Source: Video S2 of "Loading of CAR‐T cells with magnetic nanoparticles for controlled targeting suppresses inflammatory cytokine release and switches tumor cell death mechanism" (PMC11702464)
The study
The authors load human CAR-T cells with superparamagnetic iron oxide nanoparticles (SPIONs) so that they can be steered by a magnet, and test how loading affects T cell functions and their interaction with tumor cells in culture.

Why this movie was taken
To follow tumor cells and T cells together over time. Primary human CD3+ T cells were electroporated with mRNA encoding a CAR against the melanoma antigen CSPG4, loaded with 80 µg Fe/mL SPIONs for 4 h, then added to A375M human melanoma cells at a 20:1 ratio. Single panel: greyscale 3D rendering from a Nanolive microscope, one image every 2 min; axes in micrometres, about 100 µm per side. No clock or marker label is printed. About 499 images are distinct; most frames are repeats.

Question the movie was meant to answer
How do the T cells and tumor cells behave towards each other, and does the shape or attachment of the tumor cells change over time?

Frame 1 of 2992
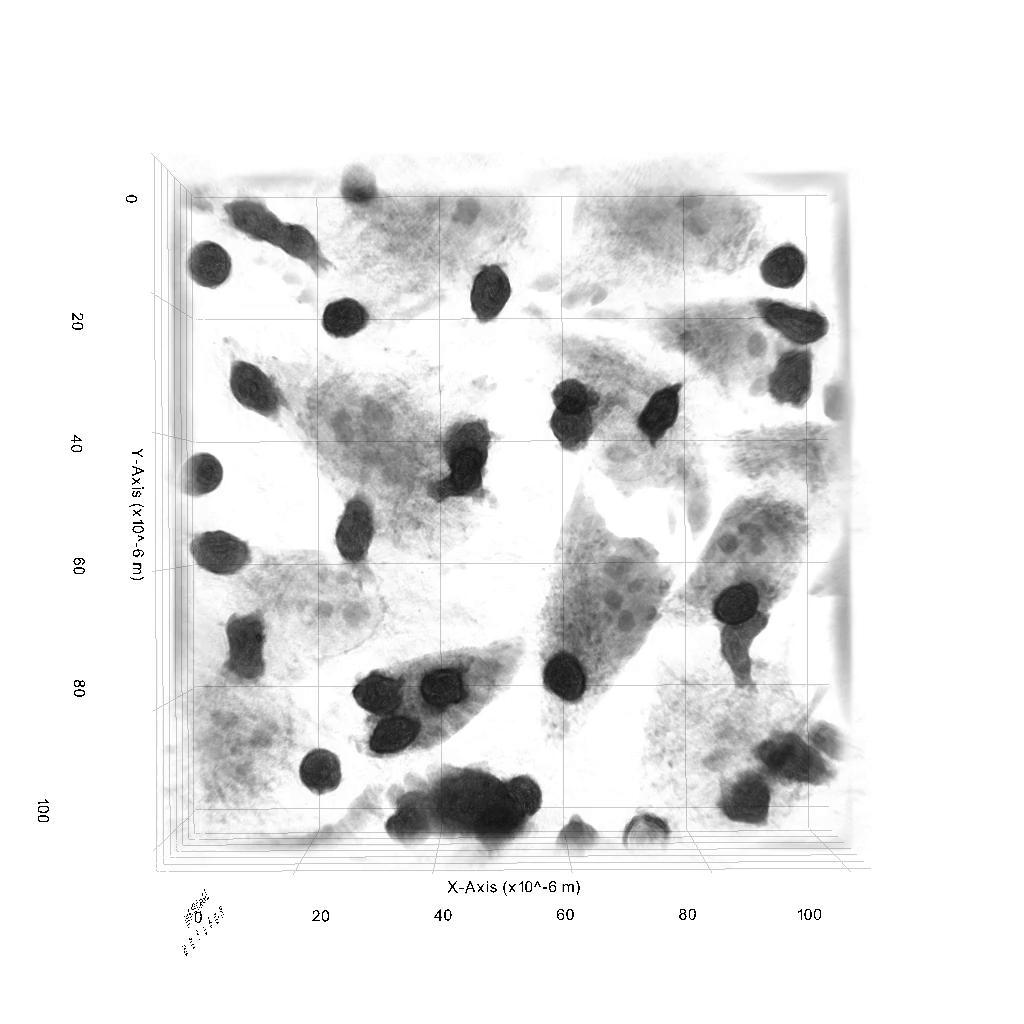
This is a killing assay between two human cell types, seen without labels through differences in refractive index, so dense cells look darkest. The A375M melanoma cells are the large, thin, spread ones, gripping the substrate through adhesions; several show a pale nucleus with multiple dense nucleoli. The compact dark cells, about 6–9 µm across, are the T cells, whose nucleus nearly fills the cell. The iron load may add to their density, but individual particles cannot be identified here.

The T cells carry a transient, mRNA-encoded CAR. From other work, CAR binding to CSPG4 should drive synapse formation and the release of perforin and granzymes, after which the target rounds up, blebs and loses adhesion. The experiment asks whether SPION-loaded T cells still do this.

At this point most tumor cells remain spread, with sharp edges and fine cytoplasmic texture, so most appear viable and attached. T cells have already reached them: three sit on one spindle-shaped melanoma cell, and others overlap its neighbours. Some T cells are round, while others are elongated or tailed, suggesting active crawling. Overlap alone does not prove a synapse. A dense clump at the lower edge is probably T cells around an already contracted tumor cell, but its makeup is unresolved.

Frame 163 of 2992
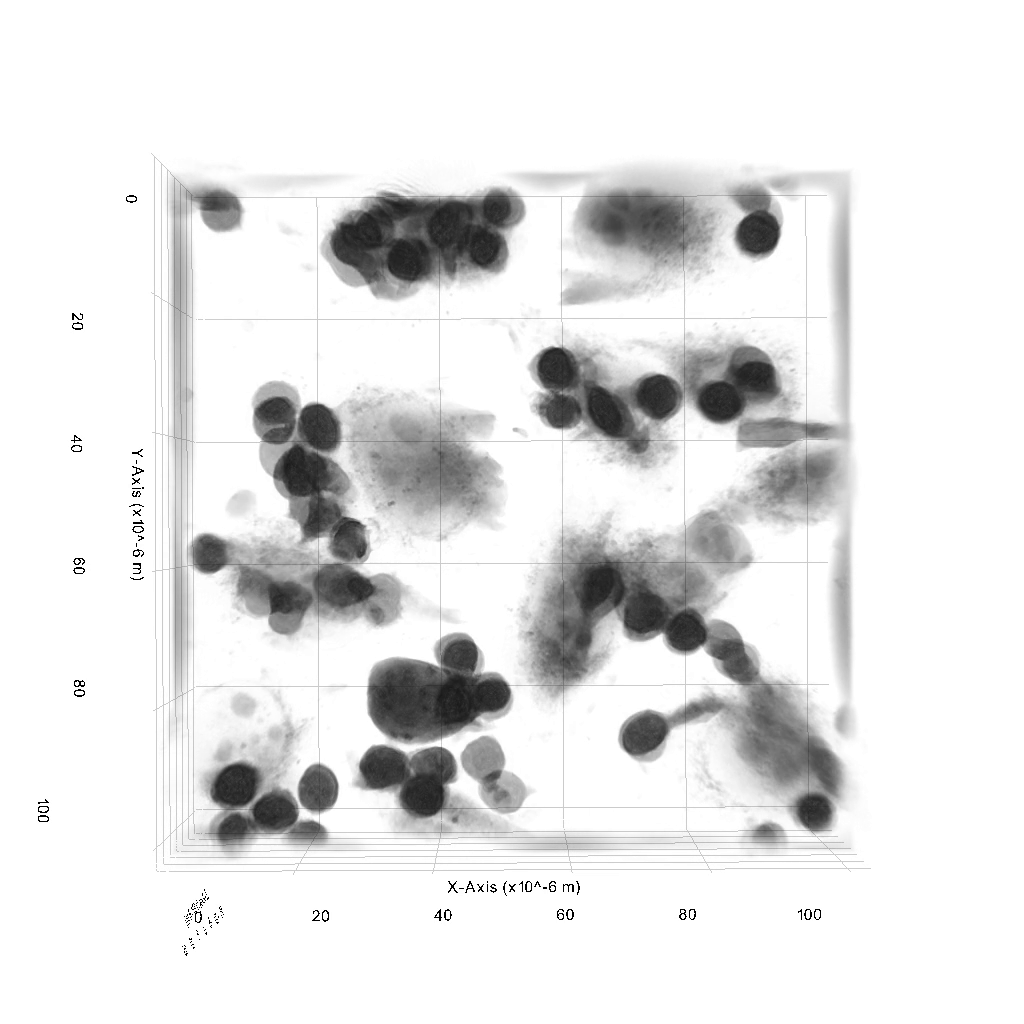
Over roughly 54 minutes (about 27 images), the T cells shift from searching to sustained engagement, and the first tumor cells lose their spread shape. Early on, many T cells are elongated and crawling; later most are round and packed in groups against melanoma cells. This fits a CAR-driven stop signal with synapse formation, although T cell–T cell adhesion could add to the clustering.

The spindle-shaped melanoma cell that carried three T cells shortens, then becomes a compact, smooth-edged, denser body with T cells still attached. Its adhesions have probably released while its actomyosin cortex contracts, as expected after a granzyme hit, but membrane rupture is not visible. At the top, T cells line up along a thin spread cell, which is then replaced by a dense cluster. Other targets narrow or blur but stay attached, so the response is not synchronous.

The clump at the lower edge loosens into T cells over a still-elongated cell, weakening my earlier reading of a contracted target.

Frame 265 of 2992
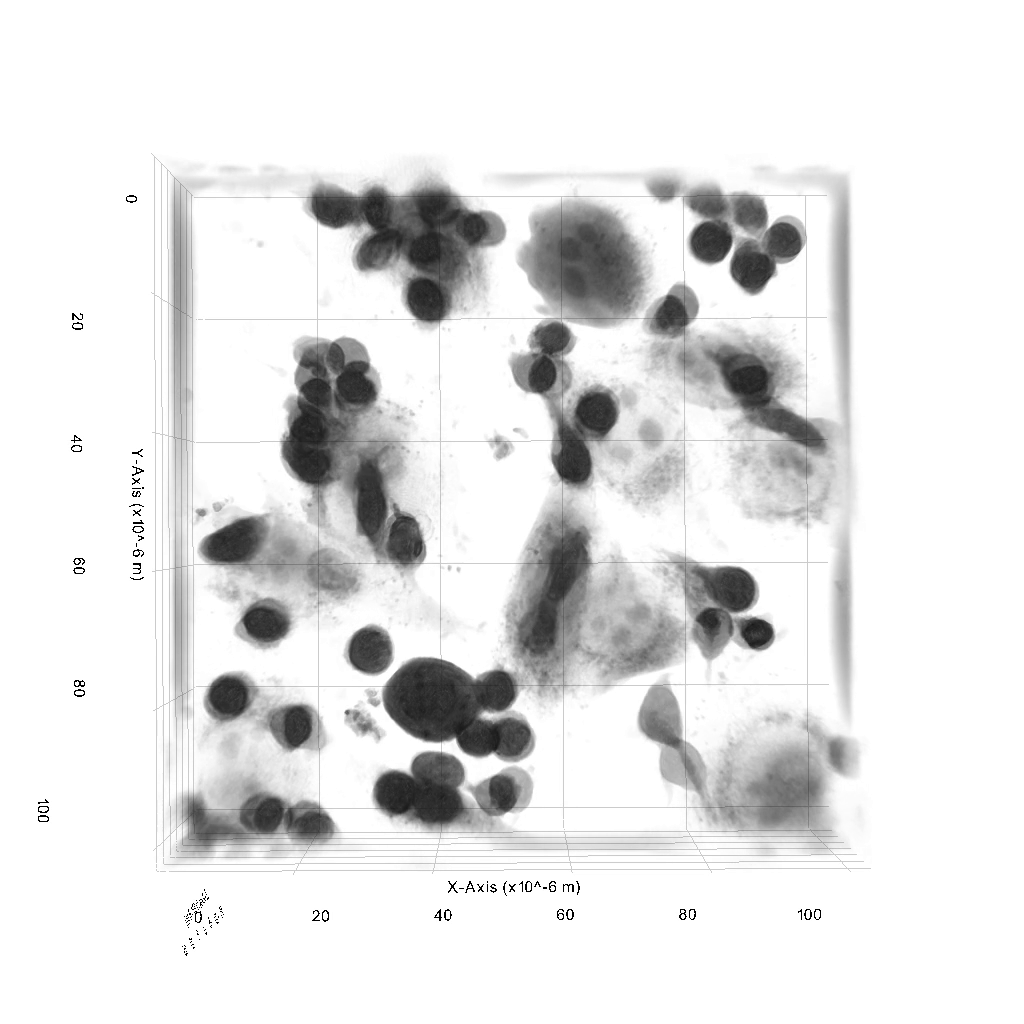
Over about 34 minutes, the melanoma cells diverge in fate while T cells keep scanning. The contracted target below centre becomes rounder and denser with T cells still attached. This suggests lost adhesion and cortical contraction, but no blebbing or swelling marks death, and mitotic rounding remains possible.

The large cell at the top also draws in its ragged edge and thickens, late in the interval. Its nucleoli remain visible and no T cell clearly sits on it, so a direct hit cannot be assumed. Other targets stay spread despite contact: two near the centre flatten enough to show nucleoli, and the central-left cell narrows, then thins out beside the T cell group.

Several T cells elongate again, some stretching along a tumor cell's long axis, so my earlier "sustained engagement" was too strong: some contacts are probably brief or mobile. One T cell there carries a clear bubble, perhaps a bleb from stress or damage.

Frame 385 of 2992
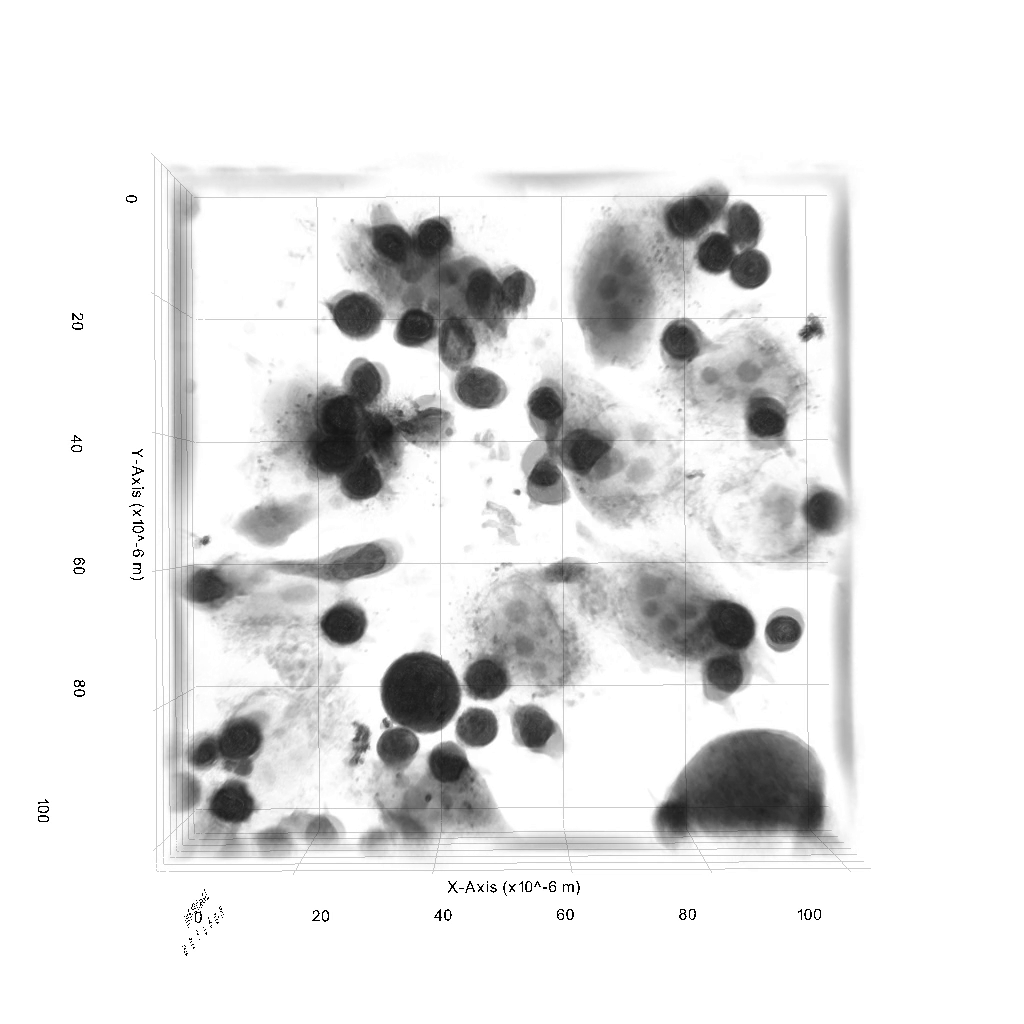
Over about 40 minutes, T cell contact leads to opposite outcomes in neighbouring melanoma cells. The clearest new response is in the lower-right corner, where T cells climb onto a flat target, which then thickens into a smooth, dense dome with T cells at its flanks. This order fits CAR-triggered injury, with adhesions released and the cortex contracting, but the membrane shows no blebs or rupture. The earlier contracted target becomes a dense sphere about 12 µm across. Rounded for over an hour without dividing, it now looks less mitotic; its shrinkage could mean early apoptosis, but a living cell that has only lost its adhesions and pulled itself tight would look similar.

Near the centre, an elongated T cell slides off its target, trailing a long tail, and the melanoma cell stays spread with clear nucleoli, so contact alone does not commit it to detachment. On the left, T cells tighten into a rosette that hides the target's fate.

The top cell re-spreads, then narrows again, so its earlier retraction was reversible rather than a first step to death.

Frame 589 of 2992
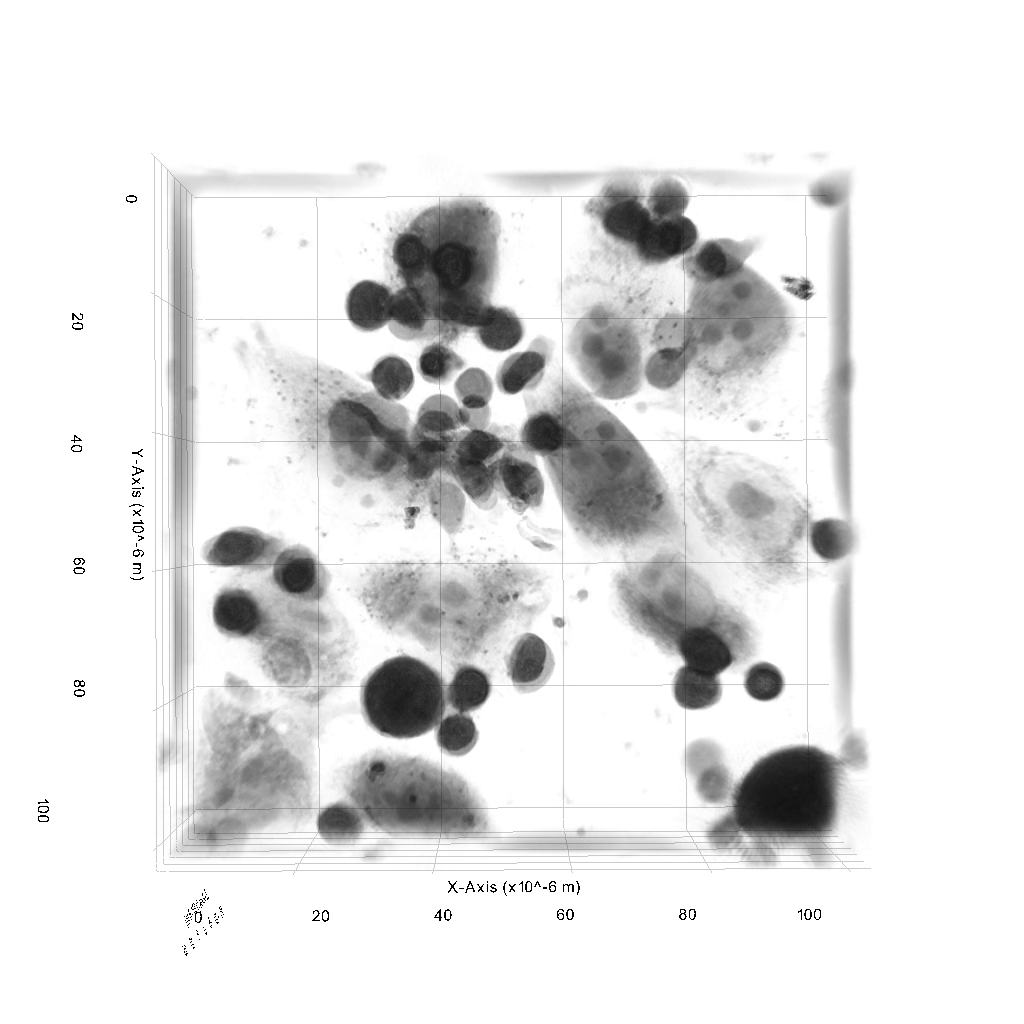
Over about 68 minutes, the T cells keep moving between targets, while only a minority of melanoma cells go on to full rounding. The lower-right cell carries on from its dome stage, shrinking steadily to a much smaller, very dense body with T cells and pale lobes at its base. Adhesion loss followed by volume loss would explain this; whether the lobes are blebs is unclear. The older sphere hardly changes, so it neither divides nor visibly ruptures.

The rosette on the left opens early, exposing a flat melanoma cell with intact nucleoli. Tight clustering had therefore not destroyed it, and T cells later crowd onto its edge again. The central target behaves differently: one T cell stays on it for most of the interval while another slides along its flank, and the tumor cell lengthens and thickens but remains attached. Long contact plus contraction is consistent with a synapse, though ordinary shape change could look the same. A pale, granular T cell beside the group barely moves, suggesting damage.

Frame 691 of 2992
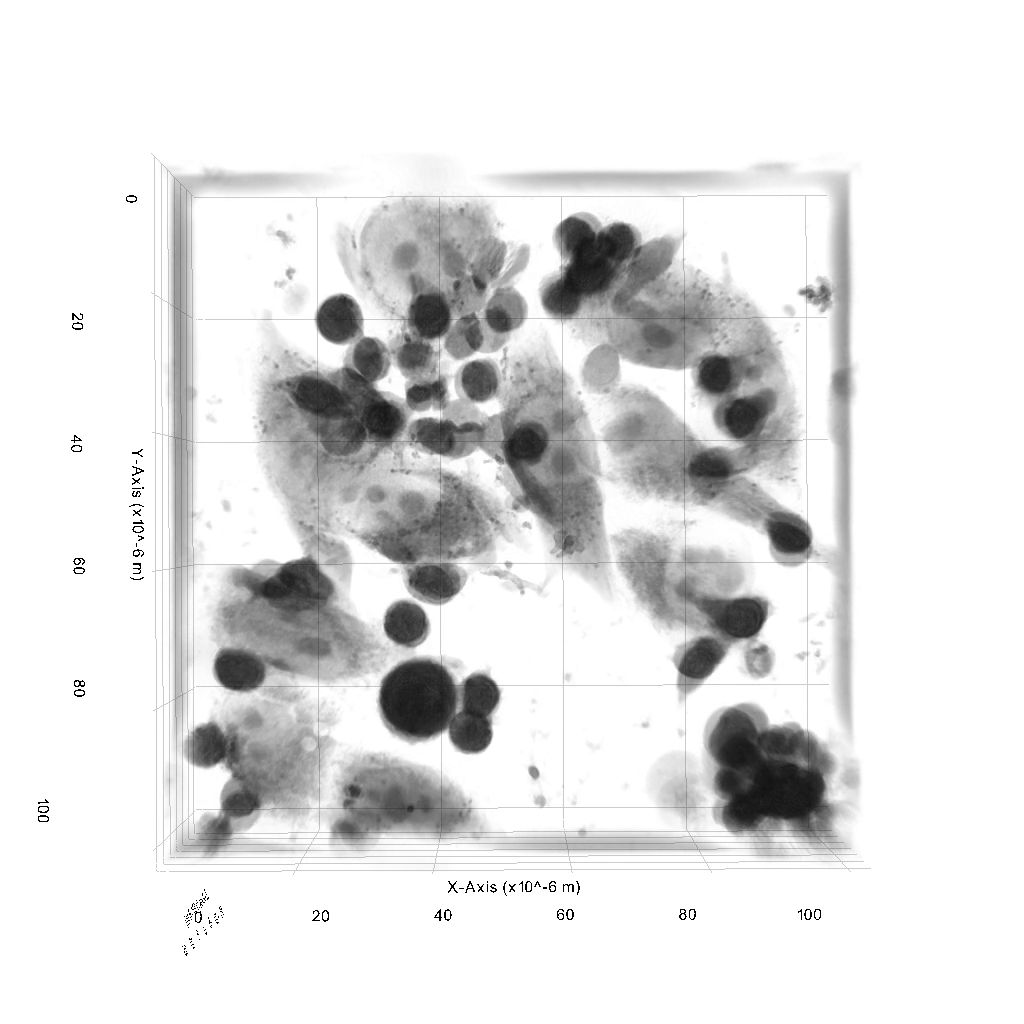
Over about 34 minutes, the lower-right melanoma cell enters a new phase while most other targets stay attached. After holding a smooth, dense shape for roughly the first half, it gives way within a few images to a cluster of lobes. Late apoptotic blebbing or fragmentation would explain this, as cortical contraction pushes cytoplasm through weakened membrane. However, many lobes are T cell-sized, so attached T cells probably contribute. The older sphere stays intact, so rounding has not led to rupture there.

A second melanoma cell at the top, to the left of the one that retracted and re-spread earlier, starts compact and dense beneath T cells, then thins and re-spreads, exposing its nucleus as the T cells shift to its lower edge. Below the centre, a flat cell contracts into a dense, knobby body late on and flattens again within a few images, another reversible contraction. The central target stays adherent, narrowing to a spindle despite repeated T cell contact, while its right-hand neighbour elongates with a T cell at its tip.

A small, dense round cell on the right, probably a T cell, abruptly turns pale and granular. Such loss of dry mass suggests membrane failure, so death is probably not confined to the tumor cells.

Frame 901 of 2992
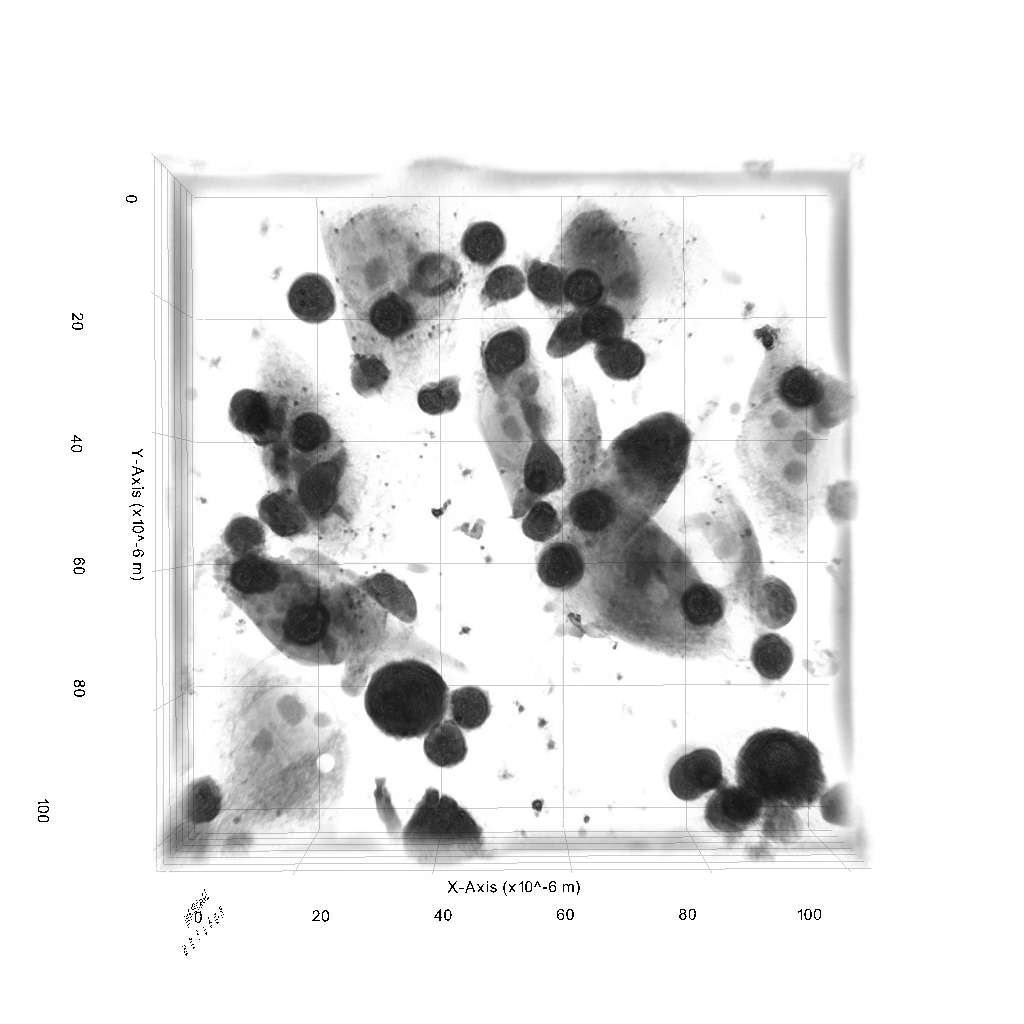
Over about 70 minutes, most melanoma cells contract and re-spread under T cell contact, and irreversible detachment stays rare. T cells crowd the central target's upper end, hiding much of it as it thickens; then they disperse, leaving a flat, attached cell with a tailed T cell stretched along it. The contact was therefore not lethal in this time, whether the hit was sublethal or granules were never released. A flat cell below it stays contracted for about 10 minutes before spreading out again, and a neighbour to its right thickens into a dense body and becomes a spread spindle again about 12 minutes later, so adhesion loss can be partial and reversible.

The lower-right cluster ends as a smooth, dense sphere with T cells beside it. This weakens my fragmentation reading: most lobes were probably T cells or transient blebs. The older sphere also persists.

Late on, two T cells settle on the elongated cell at the lower edge; about 10 minutes later it condenses within a few minutes and leaves a separate strip, perhaps a torn retraction tail. Another cell beside the central group abruptly shortens from a spindle into a dense club, with a T cell at its base. Contact before collapse fits a CAR hit, but granule release is not visible and ordinary contraction remains possible.

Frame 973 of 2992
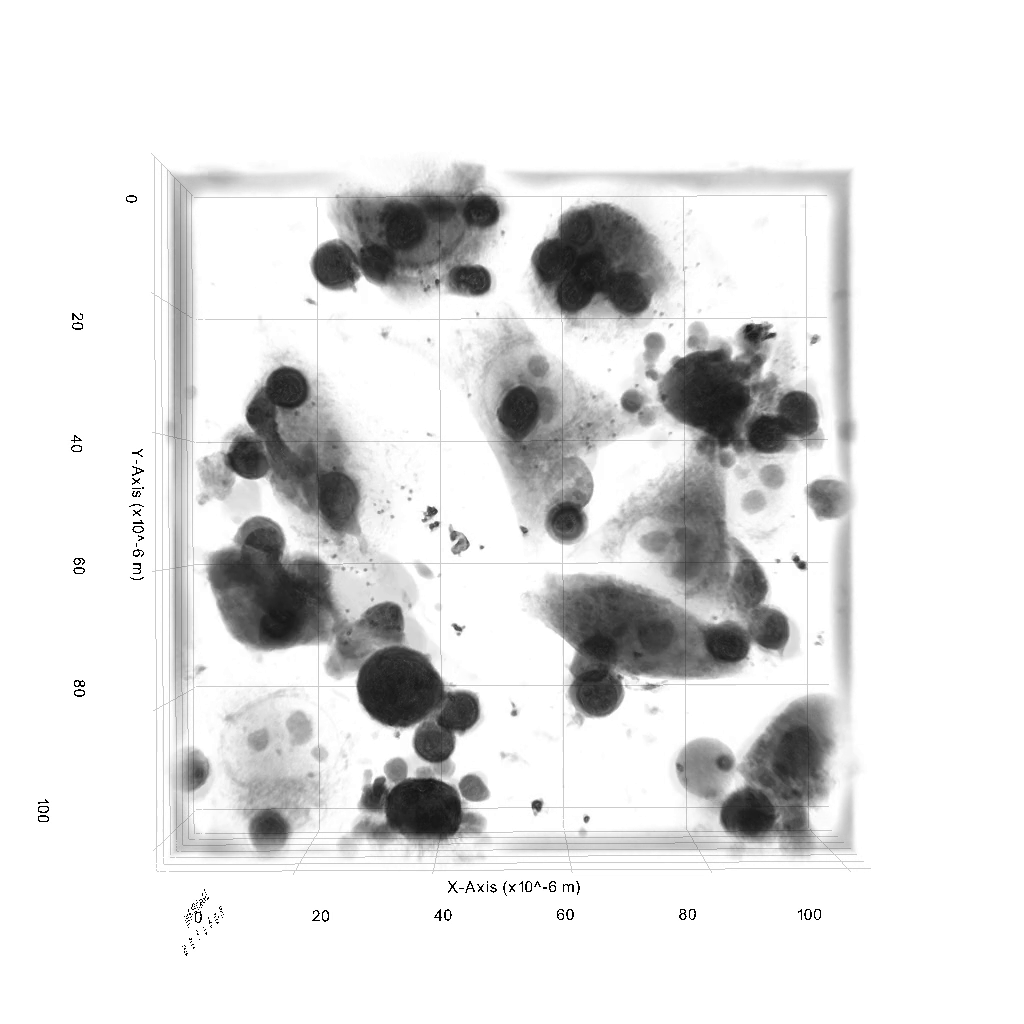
Over about 24 minutes, this field gives its clearest evidence yet of tumor cell death. Right of the central target, the club-shaped melanoma cell pulls in beneath a T cell and within about 7 minutes rounds into a dense, rough-surfaced body, which then sheds or extrudes round beads that persist. This fits apoptotic blebbing, with a contracting cortex forcing cytoplasm through weakened membrane attachments. The cell at the lower edge also rounds up and gains small lobes. T cells were on or against both just before they collapsed, which favours CAR-triggered injury over ordinary contraction, though the hit itself is not visible.

The lower-right dense cell instead becomes larger, paler and textured. It could be re-spreading, but a cell taking up water through a damaged membrane would also grow and pale. Beside it, a T cell turns pale late on, keeping only dense specks, which suggests swelling and membrane failure.

The central target flattens and widens despite a T cell over its nucleus, whereas its lower neighbour abruptly contracts into a thick spindle. The older sphere persists.

